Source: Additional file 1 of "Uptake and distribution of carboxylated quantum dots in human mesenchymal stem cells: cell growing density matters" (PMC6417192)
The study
The authors incubate cultured human bone marrow mesenchymal stem cells from healthy donors with non-targeted, carboxyl-coated CdSe/ZnS quantum dots (emission peak 625 nm, 8 nM), and use microscopy and flow cytometry to study uptake, viability and where the dots are found in cultures of different cell density.

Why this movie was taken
It shows living cells under the effect of trypsin, the enzyme used to detach cells from the culture surface, after 24 h with quantum dots. Three panels show the same field on a confocal microscope: left ("All"), the overlay; middle ("605/75"), quantum dot fluorescence through the 605/75 nm filter, in orange-red; right ("Trans"), the transmitted-light image of the cells. Quantum dots are the only fluorescent label shown. Cell density, frame interval, total duration, scale and the moment of trypsin addition are not stated for this movie.

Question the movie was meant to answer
What happens to the cells and to the quantum dot signal under trypsin, and does the position of the signal relative to the cells change?

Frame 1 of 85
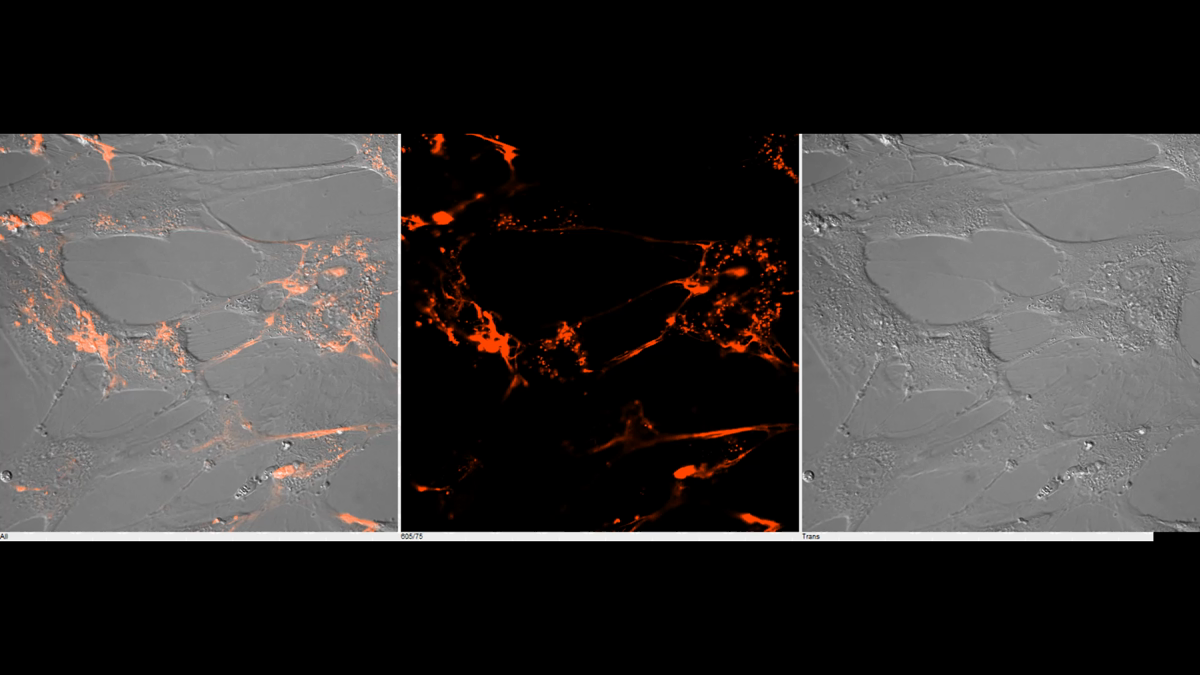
These mesenchymal stem cells are still spread and anchored, so trypsin has had little or no visible effect yet. The transmitted-light image shows thin, flat cells joined by long processes, with cell-free substrate between them and granular, vesicle-rich cytoplasm in their central parts. Such cells hold this shape by pulling with actomyosin on integrins bound to matrix proteins such as fibronectin; in other cultures human mesenchymal stem cells take plasma fibronectin from the medium and build it into stretched fibrils within 24 hours [PMC3741624]. Trypsin cuts these extracellular attachments, so the tension that now stretches the cells should pull them inward.

After 24 h, the quantum dots sit in two kinds of place. Separate puncta scatter through the granular cytoplasm, as expected of endocytosed dots: in skin mesenchymal stem cells, carboxyl-coated dots reach late endosomes and lysosomes by 24 h [PMC5480321]. Elsewhere the dots mark branching strands, cords and dense clumps, some running along cell borders or between neighbours. That is not a vesicle pattern, and these dots probably coat matrix fibrils or material on the cell surface; the authors caption a companion movie as showing stained extracellular matrix. A single view still cannot rule out thin cell processes or large aggregates.

Trypsin offers a test: dots inside vesicles should travel with the retracting cell body, whereas dots on matrix should stay behind, come loose or be dragged along as a sheet.

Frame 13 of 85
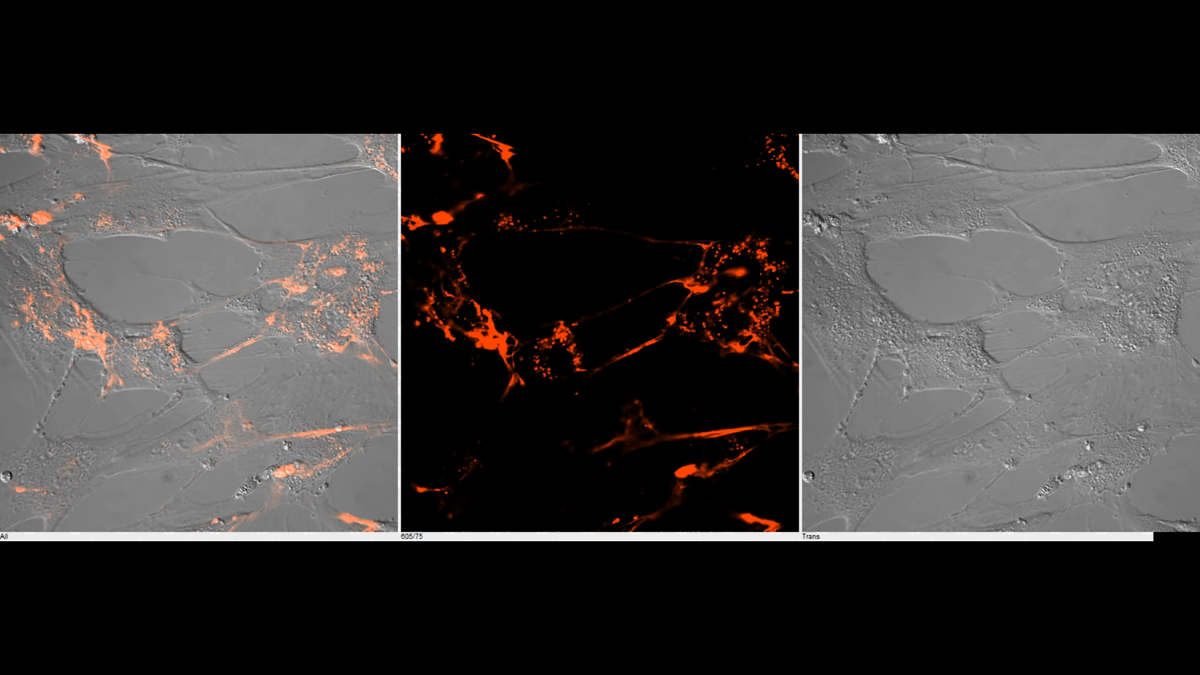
The granular cell below the large gap has already begun to retract, while most of the cells around it remain spread. Its margin facing the granular cell across the gap has drawn back steadily from the first frames, by about 2% of the field width, and short fibres now cross the strip it has left. That is what actomyosin tension does once some attachments yield, so trypsin is probably already cutting this cell's anchors, although spontaneous contraction could look the same.

The quantum dot puncta in that cell travel as a group with the margin, keeping their arrangement around a dark oval that is probably the nucleus. Small rearrangements within the group fit vesicle traffic, or slight focus change. The thick clump and the bridging strands shift much less, and puncta in the flat cell above the gap do not move, so the whole field has not drifted. This first difference supports the two pools: puncta carried as cell contents, probably in endosomes and lysosomes, and strands held by something else. No quantum dot material has visibly come loose.

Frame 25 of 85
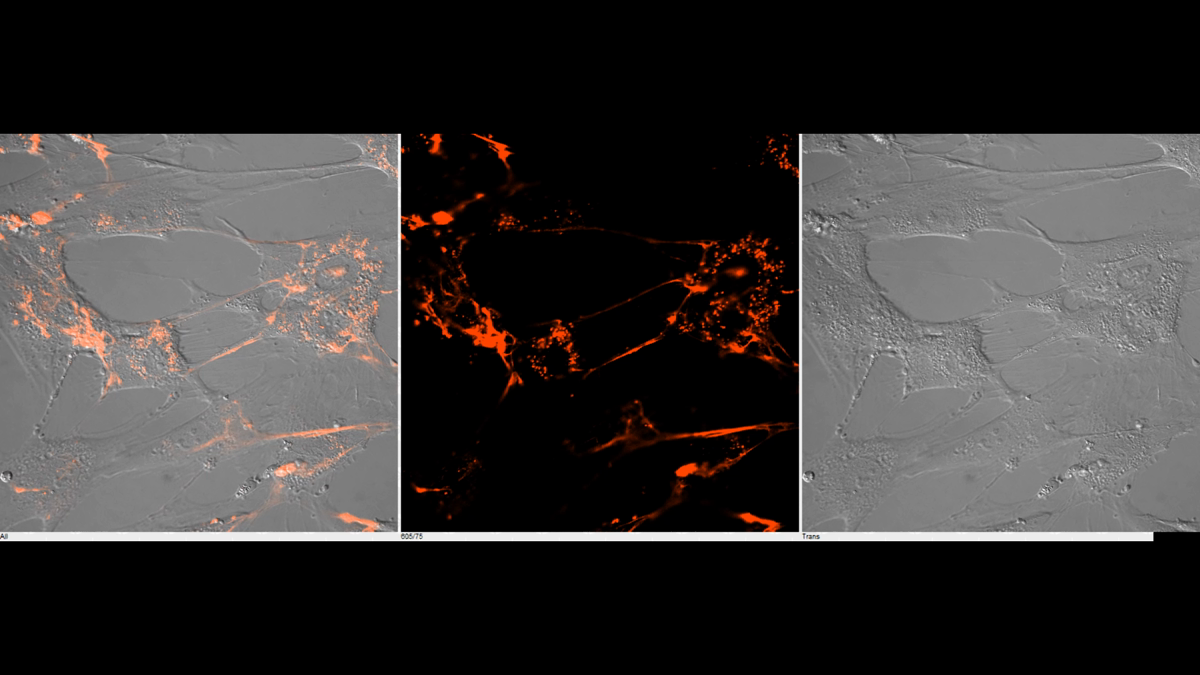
The second granular cell, across the large gap, loses one of its long attachments in this interval. A process from its upper margin reached obliquely to the flat cell above the gap; its far end lets go at about frames 19 to 25 and now stands free, shortened by about 5% of the field width. A process under tension does this when its distal adhesion fails, so trypsin has probably cut that contact, although adhesions also fail on their own. No dots mark the process.

The first granular cell, below the gap, keeps retracting. Its facing margin has withdrawn by about 3% of the field width since the start, and its quantum dot puncta follow as a group, as vesicles inside the moving cytoplasm should.

The upper strand bridging the two granular cells has become clearer and slightly straighter while total dot signal is unchanged, so it is either pulled taut or brought into the focal plane. The bridging strands move much less than the puncta, although the near part of the lower one is drawn toward the retracting cell. They are therefore pulled but not cut, and nothing has visibly detached.

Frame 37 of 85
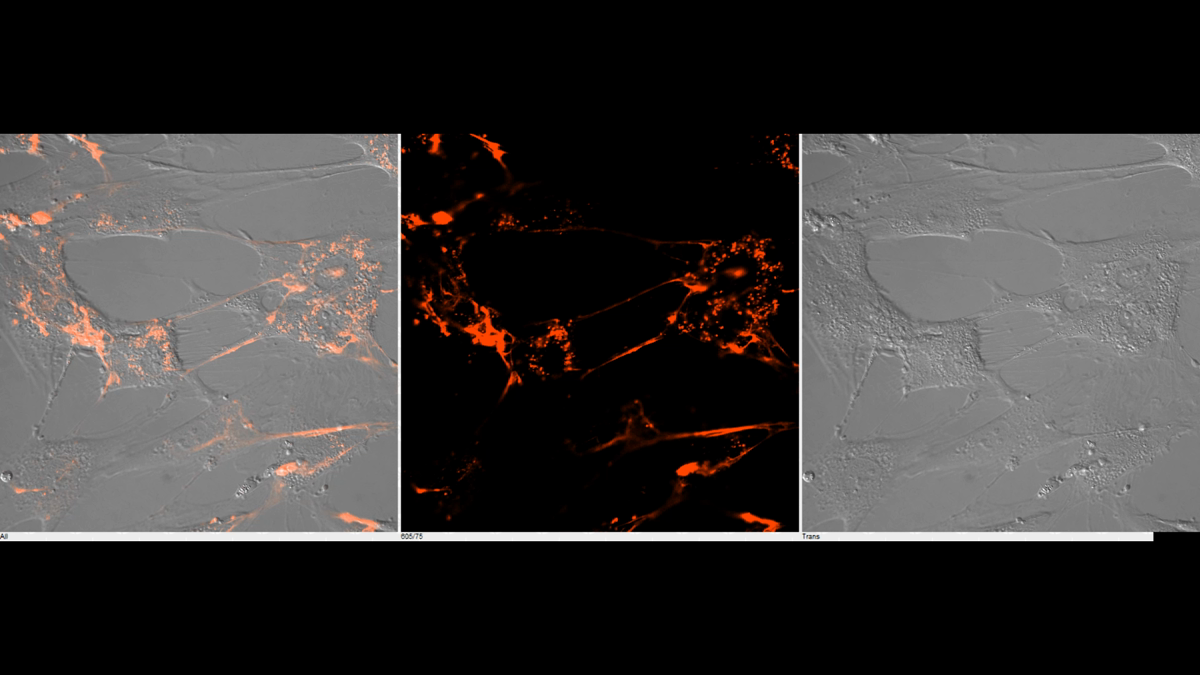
The granular cell below the large gap continues to retract. Its margin facing the neighbour across the gap has become steeper and straighter, with a finely serrated edge, and has now withdrawn by nearly 5% of the field width. The quantum dot puncta near it have drawn into a narrow row. This is what a contracting edge does when some anchors yield and others hold: cytoplasm moves inward, and membrane stretches into short retraction fibres at the remaining contacts. In HeLa cells detached with another enzyme mixture, partial loss of adhesion likewise triggers actomyosin-driven retraction that leaves such fibres [PMC10165398].

The released process of the second granular cell keeps shortening toward its base, smoothly rather than in a snap, so the cell is probably reeling it in by contraction and membrane uptake.

The two dot pools now separate measurably. The puncta have moved inward about 3% of the field width with their cell, while the bridging strands and long cords have moved only about 1% or less. The puncta thus behave as cell contents and the strands as something held outside the moving cytoplasm, although neighbouring cell processes remain possible. No dots have visibly been released.

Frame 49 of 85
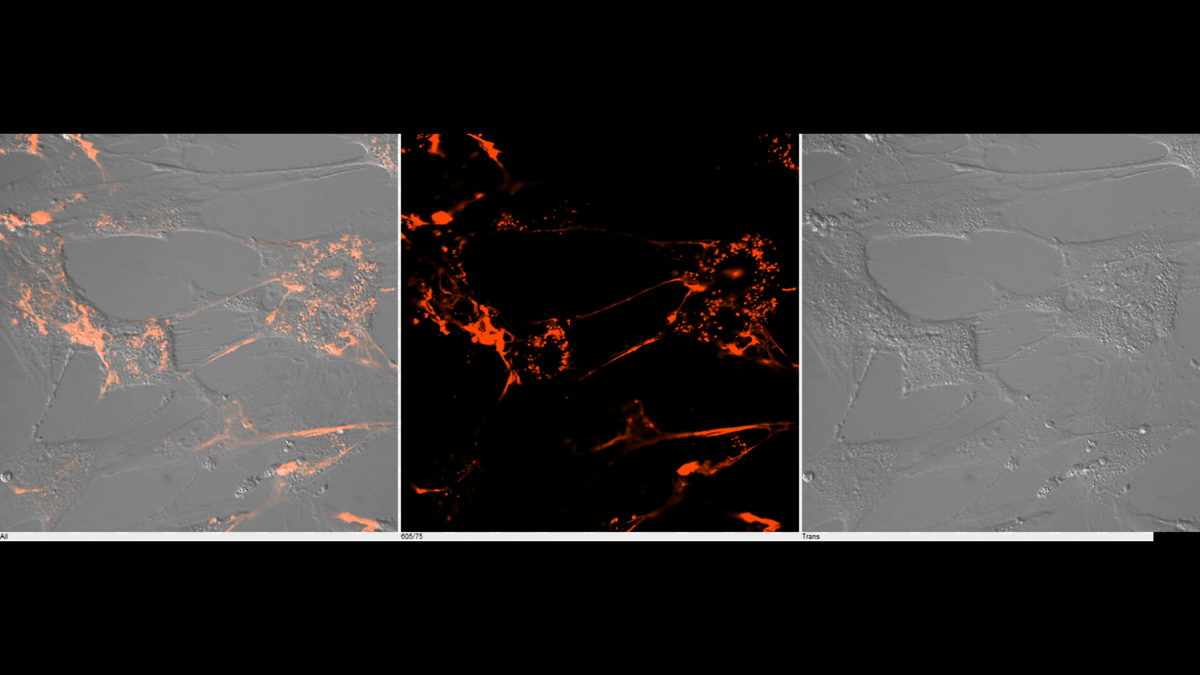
The granular cell below the large gap keeps contracting, more slowly than at the start. Its margins are concave between corners that hold, as actomyosin tension produces when the stretches between surviving adhesions yield first, and the lower margin now rises along with the serrated side. Trypsin has probably weakened its anchorage without freeing it. The second granular cell has now taken in its released process almost completely, and its outer margin and the puncta beside it have begun to shift inward by about 1% of the field width. That displacement is better evidence of contraction than cytoplasmic texture, which is softer across the whole field here and so reflects focus.

The quantum dot puncta in both cells rearrange locally but move mainly as groups with their cells, so the vesicle pool remains inside. Almost no signal is left in the strip the first cell's serrated margin has vacated, so few if any dots stay behind on the substrate there. The bridging strands bend or stretch a little toward the contracting cell while keeping their connections, and no dots visibly come loose. What the strands coat, matrix or thin process, is still open.

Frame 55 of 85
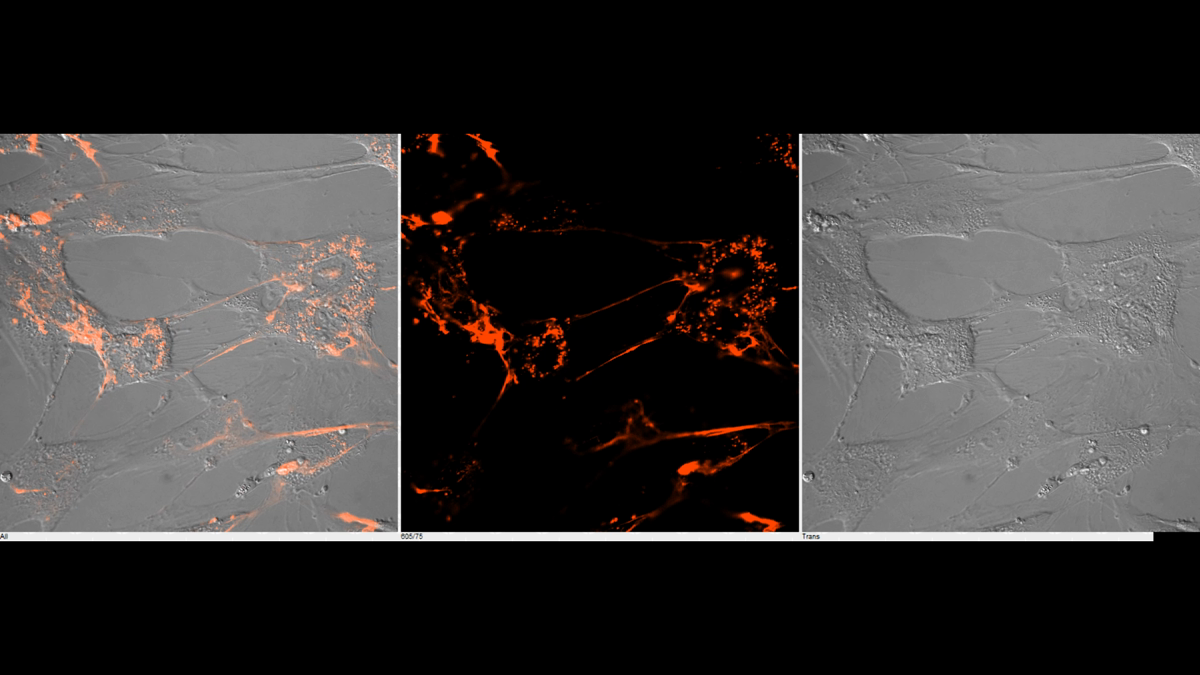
The granular cell below the large gap contracts a little faster over this short interval. Its serrated side withdraws by about another 1% of the field width, its lower margin follows upward, and the opposite corner stays pinned, with short fibres still tethering the serrated side. The change remains gradual, so actomyosin is probably gathering a cell whose anchors trypsin has cut only in part. The coarser texture appears in distant flat cells too, so much of it is focus; the margin's movement is the real evidence.

The lower bridging strand now tells more about what the dots coat. At the start it ran along a thin, beaded cell process between the two granular cells. Here the process has bowed away from it, while most of the dots remain in a straight strand with no process visible beneath. That favours a stretched matrix fibril over dots inside that process, although a fibre too thin to see in transmitted light is not excluded.

The puncta continue to travel inside their cell, and the strip it has vacated is dark. A strand of dots has become plainer along the fibre trailing from the pinned corner. No dots visibly come loose.

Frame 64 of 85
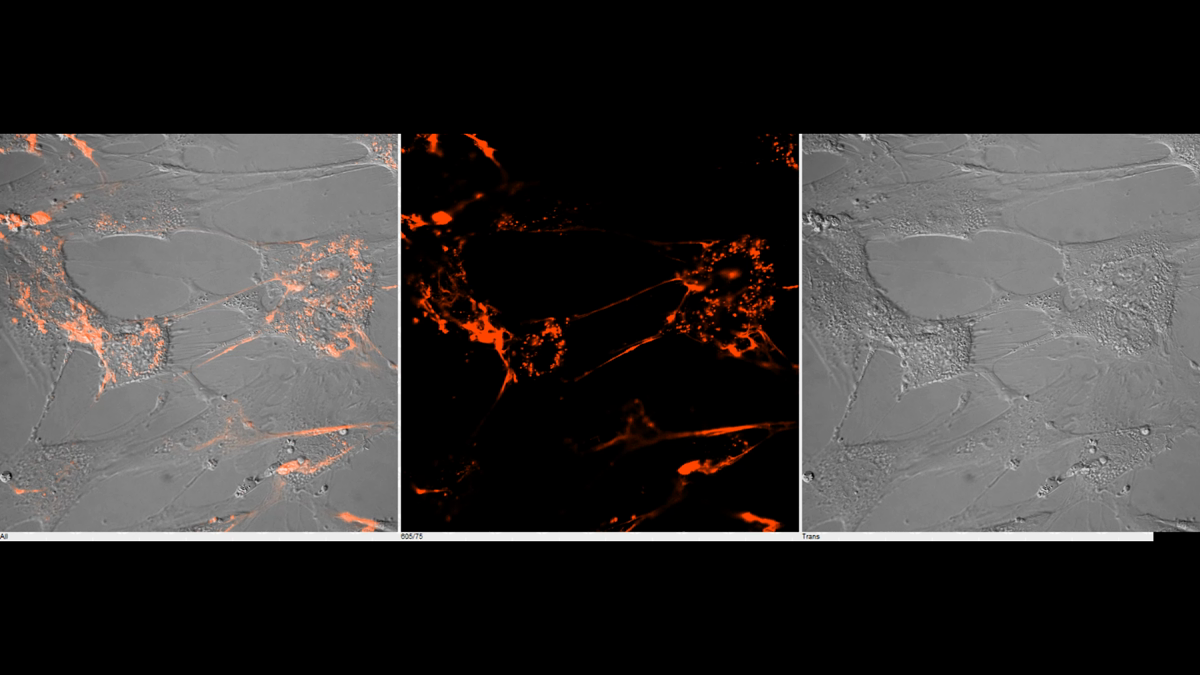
The second granular cell, across the large gap, is now clearly contracting as well. Its outer margin and the quantum dot puncta beside it have moved inward together, by about 2% of the field width since the start, and most of that came after frame 37. The first cell, below the gap, withdraws a little further and becomes more compact between its corners. Both changes are gradual, so actomyosin is probably gathering cytoplasm inward against anchors that trypsin has only partly cut. Texture has coarsened across the whole field, so relief alone would not show this; the shared movement of margin and puncta does.

Quantum dot puncta stay around the probable nucleus of each region and travel with it, so the vesicle pool remains inside. The main lower bridging strand stays straight beside the bowed cell process. The faintest strands, along the gap's upper edge and from the first cell's pinned corner, have dimmed, which could mean thinning or a change of focus. No dots visibly come loose.

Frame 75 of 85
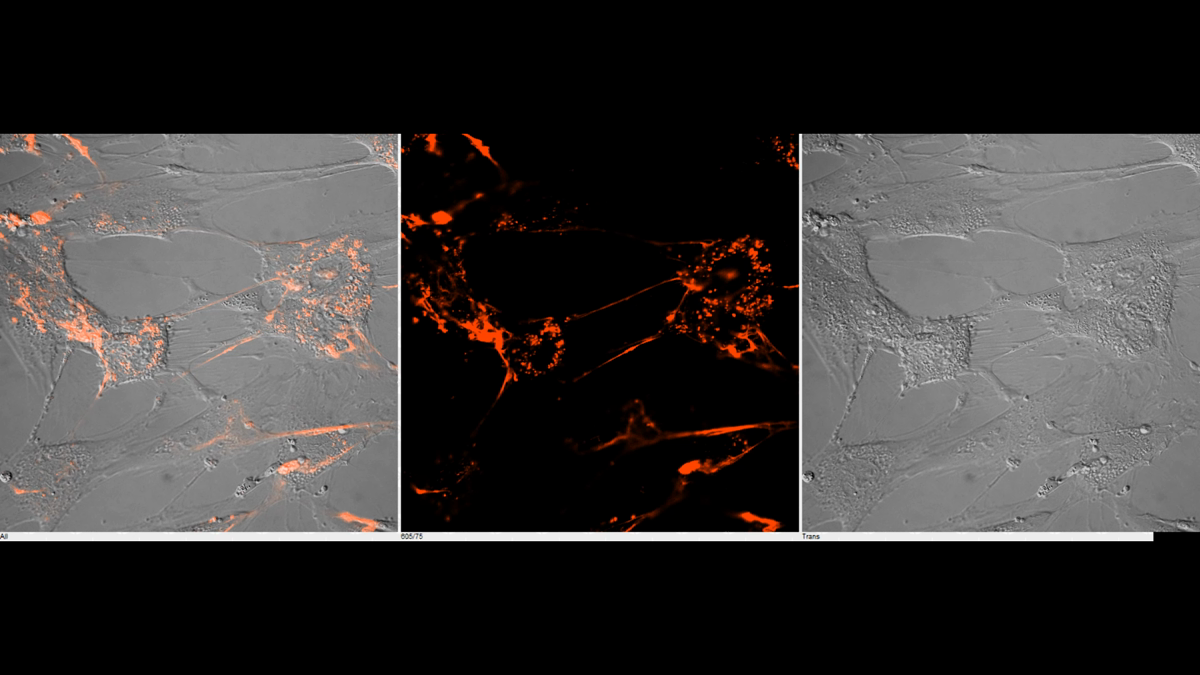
The second granular cell is now the one retracting faster. Its outer margin and the puncta next to it keep moving inward, and short fibres extend from that margin over the strip it has left, as in the first cell earlier. The first granular cell, below the large gap, has nearly stopped at its serrated side, while its lower margin still creeps inward between corners that hold. The remaining anchors there probably now carry the tension.

In the first cell, the quantum dot puncta form a more complete ring around the probable nucleus. The two sides of the ring have travelled almost equally far, so the nucleus and its surrounding vesicles have mainly been carried together, with only slight crowding. Beside it, the thick clump has shifted and drawn out into separate cords in the same direction as the puncta of the adjoining cytoplasm. The clump is therefore probably attached to the cells it lies on, unlike the straight bridging strands, which move much less.

The bridging strands are still continuous, so trypsin has not visibly cut what they coat, and no dots visibly come loose. Strands that persist beside a process that has bowed away fit matrix fibrils, but retraction fibres could also persist.

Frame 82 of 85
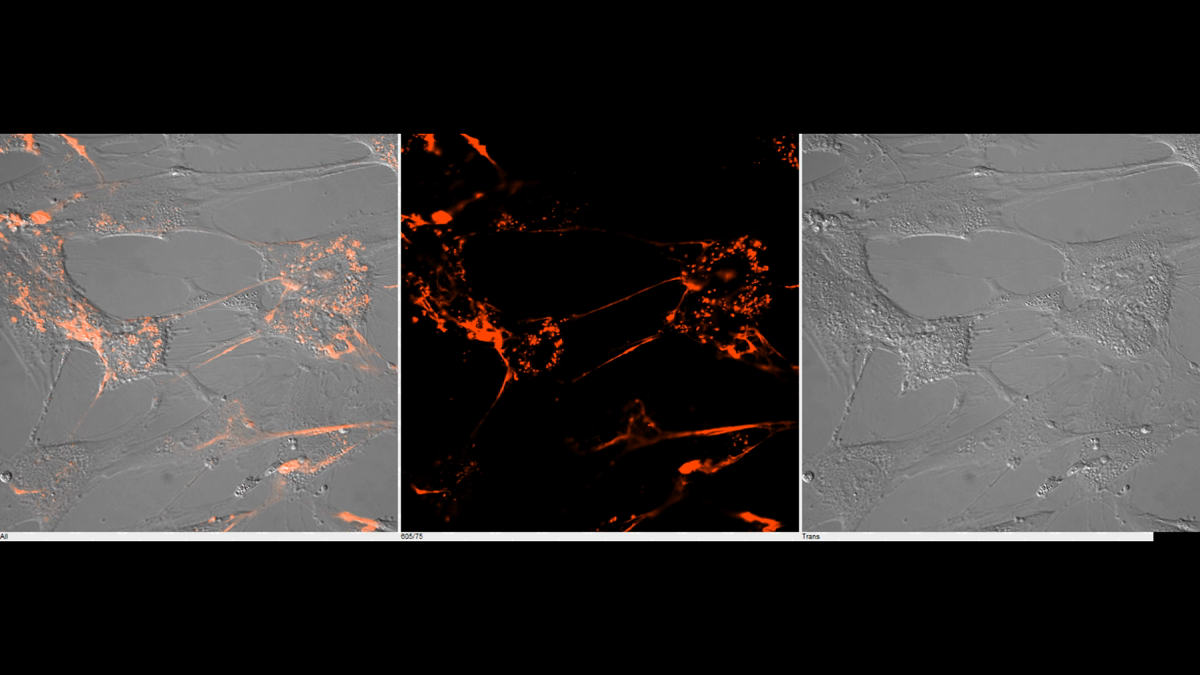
The first granular cell nearly holds its contracted shape, while the second goes on retracting. In the first cell the serrated side, concave lower margin and pinned corners barely move, so its remaining anchors probably balance actomyosin tension, and trypsin has only partly freed it. Across the gap, the second cell's outer margin and neighbouring puncta creep inward together, and fine fibres still tie that margin to the substrate. The flat cells around them stay attached.

In the first cell, quantum dot puncta shuffle locally and the ring around the probable nucleus looks slightly more open, so vesicle movement or focus contributes to its shape. The dots stay within the cytoplasm, as expected for endosomes and lysosomes.

The bridging strands and cords persist. The faint strand along the gap's upper edge is still present, and the one trailing from the pinned corner is brighter than before, so their dimming at frame 64 was more likely focus than loss. Up to this point, trypsin has visibly released no dots. Puncta have followed their cells while the bridging strands shifted far less, but without full detachment a very thin cell fibre under the strands cannot be excluded.

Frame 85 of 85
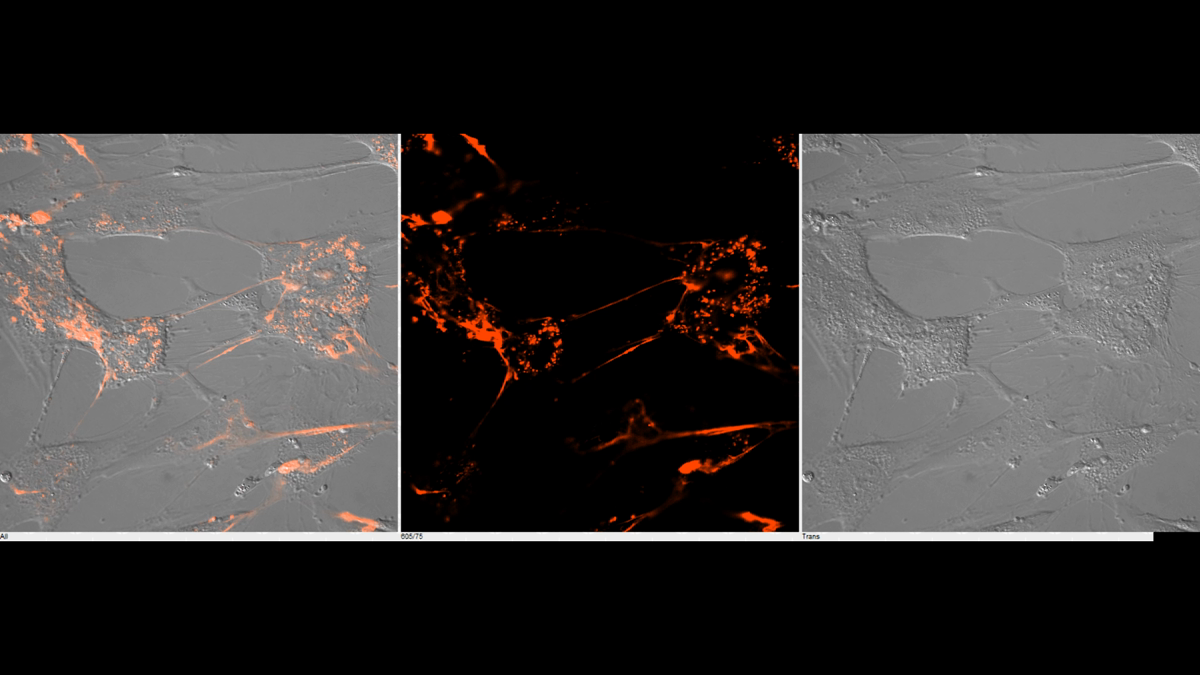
The cells end the movie still attached. The first granular cell keeps its serrated side, concave lower margin, pinned corners and short tethers, so its surviving adhesions still hold against actomyosin tension. The second cell's outer margin and puncta edge very slightly further inward, so its contraction probably had not finished. Relief is softer across the whole field while outlines stay put, which points to focus or illumination rather than relaxation.

Quantum dot puncta stay in the granular cytoplasm, as expected for endosomes and lysosomes, and the bridging strands, cords and clumps persist. Over the whole movie, then, trypsin probably loosened two cells in part, freed one long process and visibly released no dots; total dot signal stayed within about 6% of its starting value. In the first cell the serrated margin withdrew by about 8% of the field width and the puncta by about 6%, whereas the bridging strands moved 2% or less. The puncta kept their place inside the cell, but their position relative to the strands changed clearly. That supports vesicles for the puncta and matrix for at least the main lower strand, although only full detachment or a matrix label could prove it.

